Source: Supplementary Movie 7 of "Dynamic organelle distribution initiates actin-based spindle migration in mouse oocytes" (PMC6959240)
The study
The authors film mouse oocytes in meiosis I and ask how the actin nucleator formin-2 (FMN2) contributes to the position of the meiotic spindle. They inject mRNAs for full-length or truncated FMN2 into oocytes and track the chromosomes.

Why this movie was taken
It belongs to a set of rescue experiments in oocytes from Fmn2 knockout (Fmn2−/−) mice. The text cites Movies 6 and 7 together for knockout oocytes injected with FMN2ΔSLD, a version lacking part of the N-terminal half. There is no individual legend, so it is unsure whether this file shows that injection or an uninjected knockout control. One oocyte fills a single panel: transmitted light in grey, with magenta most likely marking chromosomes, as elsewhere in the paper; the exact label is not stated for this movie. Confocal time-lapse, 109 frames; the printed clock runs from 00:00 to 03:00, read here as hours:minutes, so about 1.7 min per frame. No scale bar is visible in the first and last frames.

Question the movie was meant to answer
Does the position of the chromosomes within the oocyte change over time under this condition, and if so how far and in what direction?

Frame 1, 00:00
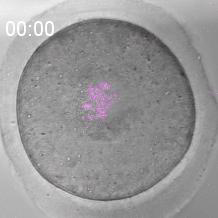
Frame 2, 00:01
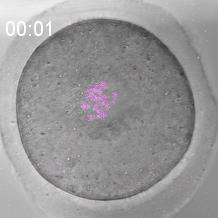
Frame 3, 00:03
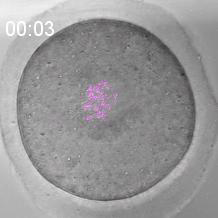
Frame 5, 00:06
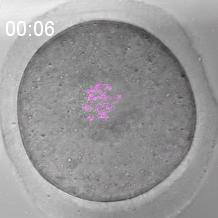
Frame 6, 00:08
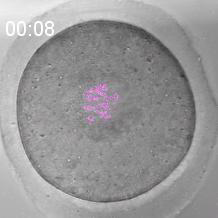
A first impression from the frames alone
The cytoplasm behaves almost like a solid while the chromosomes at its centre keep rearranging. Seen: several granules and a bright vesicle seem recognisable in the same arrangement across much of the movie, the subcortical dark pair from about frame 28 to frame 109. Earlier notes report about 86% of dark granules holding position over 30 min, against about 20% in Movie 6, which also failed to migrate. Over the same hours, the chromosome cluster beside them changes shape repeatedly. Established: FMN2-dependent actin drives much of the vesicle motion in mouse oocytes. Inference: microtubule forces inside the spindle are alive but do not couple to the surrounding cytoplasm, so the stall looks like a lack of external force and not a generally inactive cell. Two non-migrating oocytes with very different stirring would also mean that stirring and spindle transport are separable outputs of FMN2.

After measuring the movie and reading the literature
Formin-2 knockout egg barely stirs its contents
In one filmed mouse egg lacking formin-2, granules stayed almost in place for three hours, whereas one knockout egg given a formin-2 version that cannot reach the spindle appeared to remix about as fast as one normal egg, yet its chromosomes also stayed central.

First, the limits. The cause was not tested: these files hold no drug treatment, no microtubule label and one oocyte per condition, imaged differently. What follows describes 1 knockout oocyte and 5 comparison oocytes.

A mouse oocyte normally stirs its own cytoplasm as actin moves vesicles about. In Movie 7 that stirring is nearly gone. Of 40 dark granules, 37 could be followed through all 109 frames, with RMS displacement of 0.36 um in 30 min and 0.93 um in three hours (approximate scale). The fine pattern still correlates at 0.76 after 30 min and 0.56 after two hours, against a chance level of 0.08. It moves with the cell and is not a camera pattern or copied compression blocks.

The same measurement finds motion elsewhere. After 30 min the correlation is 0.29 in wild type (Movie 1), 0.35 in the full-length rescue (Movie 5), 0.25 in Movie 6 and 0.58 in wild type with the dominant-negative SLD fragment (Movie 2). Dividing by the 5-min value keeps Movie 7 highest. Structure outside each cell stays at 0.88 or above over 30 min, so drift is unlikely to explain it all. In Movies 1 and 5, however, the migrating spindle may itself mix the cytoplasm.

The identity of the movie changes the reading. The text cites Movies 6 and 7 together for dSLD, but Supplementary Fig. 1b shows this cell labelled Fmn2-/-; the dSLD row of Fig. 1i is Movie 6. A still cytoplasm in a knockout is expected: the paper's phalloidin images show almost no cytoplasmic actin there, and reduced stirring in Fmn2-/- oocytes is published for prophase. This is a new case, in meiosis I.

Two parts of the first reader's argument weaken. The chromosome cluster changes shape while staying put (0.54 um net), but its image correlation, 0.72 at 30 min, falls no further than that of the cytoplasm. And the cytoplasm nearest the chromosomes is the least stable. A live spindle uncoupled from a solid surrounding remains untested.

One part becomes sharper. In the single dSLD oocyte, the cytoplasm remixes at about the wild-type rate while the spindle stays. If typical, stirring is insufficient for migration. This fits the actin puncta in dSLD cells and the published separation of nonspecific centring from spindle off-centring. In the passages read, the source paper does not measure it. Signs of focus change in Movie 6, its falling correlation by thirds (0.34, 0.25, 0.20) and single cells keep this at 0.3.

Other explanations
1. Fixed camera pattern or compression copying. About 0.02. The best shift follows the moving cell margin (frames 61-79: 0.68 at the cell shift, 0.28 at zero lab shift), only 0.9% of 8x8 blocks repeat, and all frames are unique.
2. Focus drift or noise makes the other movies look mobile. About 0.15 as a main cause. Structure outside the oocyte stays correlated at 30 min in every movie (0.88-0.96), and short-lag normalisation keeps Movie 7 highest. Against this defence: rim brightness changes in Movie 6, outside correlation falls to 0.76 at 120 min in Movies 5 and 6, and structures outside do not test the focal plane inside the cell directly.
3. Movie 7 shows different organelles or a different plane. About 0.15; cannot be excluded, as its texture is finer than in Movie 6.
4. A generally sick oocyte. About 0.07. Chromosomes keep moving within the cluster, but there is no viability readout.
5. Spindle migration itself mixes the cytoplasm in Movies 1, 4 and 5. A possible contributor, not separated here; Movie 6 remixes without migrating.
6. The reader's view that live spindle forces do not couple to the cytoplasm. Not tested: no microtubule label. The inner zone changes more than the outer, though chromosome overlay leaking into green could contribute.

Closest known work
PMC9424315 (opened, matched passages), the nearest: bright-field image correlation shows a significant drop in cytoplasmic stirring in Fmn2-/- mouse oocytes. Same: genotype, type of measurement, direction. Differs: prophase-arrested, 0.5 s sampling over minutes, no dSLD. Left as new: hours-long persistence in meiosis I (one cell) and the dSLD comparison (one cell).
PMC7054987 (opened, matched passages): active diffusion centres large objects, including oil droplets in meiosis I, and cytochalasin D stops droplet movement. It separates nonspecific centring from specific spindle off-centring. Differs: no FMN2 domain mutants in the passages read.
PMC3128265 (opened, matched passages): Spire/Fmn2 actin network and spindle movement; stirring does not appear in the passages read.
PMC6959240 (source): F-actin and migration for the same constructs, not stirring.

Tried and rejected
Zero-shift and mirrored-image controls for fixed pattern and chance. Repeated-block check. Thirds of each movie: Movie 7 steady at 0.74-0.76 over 30 min; Movie 6 0.34, 0.25, 0.20, so its turnover is not confined to the early focus change, although the drop itself may reflect focus. The outermost zone was set aside because the cell rim dominates it (Movie 4 0.77 at 30 min there). Movie 4 is low resolution and noisy; its absolute value is not used. The common-scale tracker gives 0.00 um for Movie 7 because it moves in whole pixels; the native sub-pixel value is used. The idea that Movies 6 and 7 are the same condition was rejected. Not done: drug treatments, replicates, microtubule forces, all unavailable in these files.

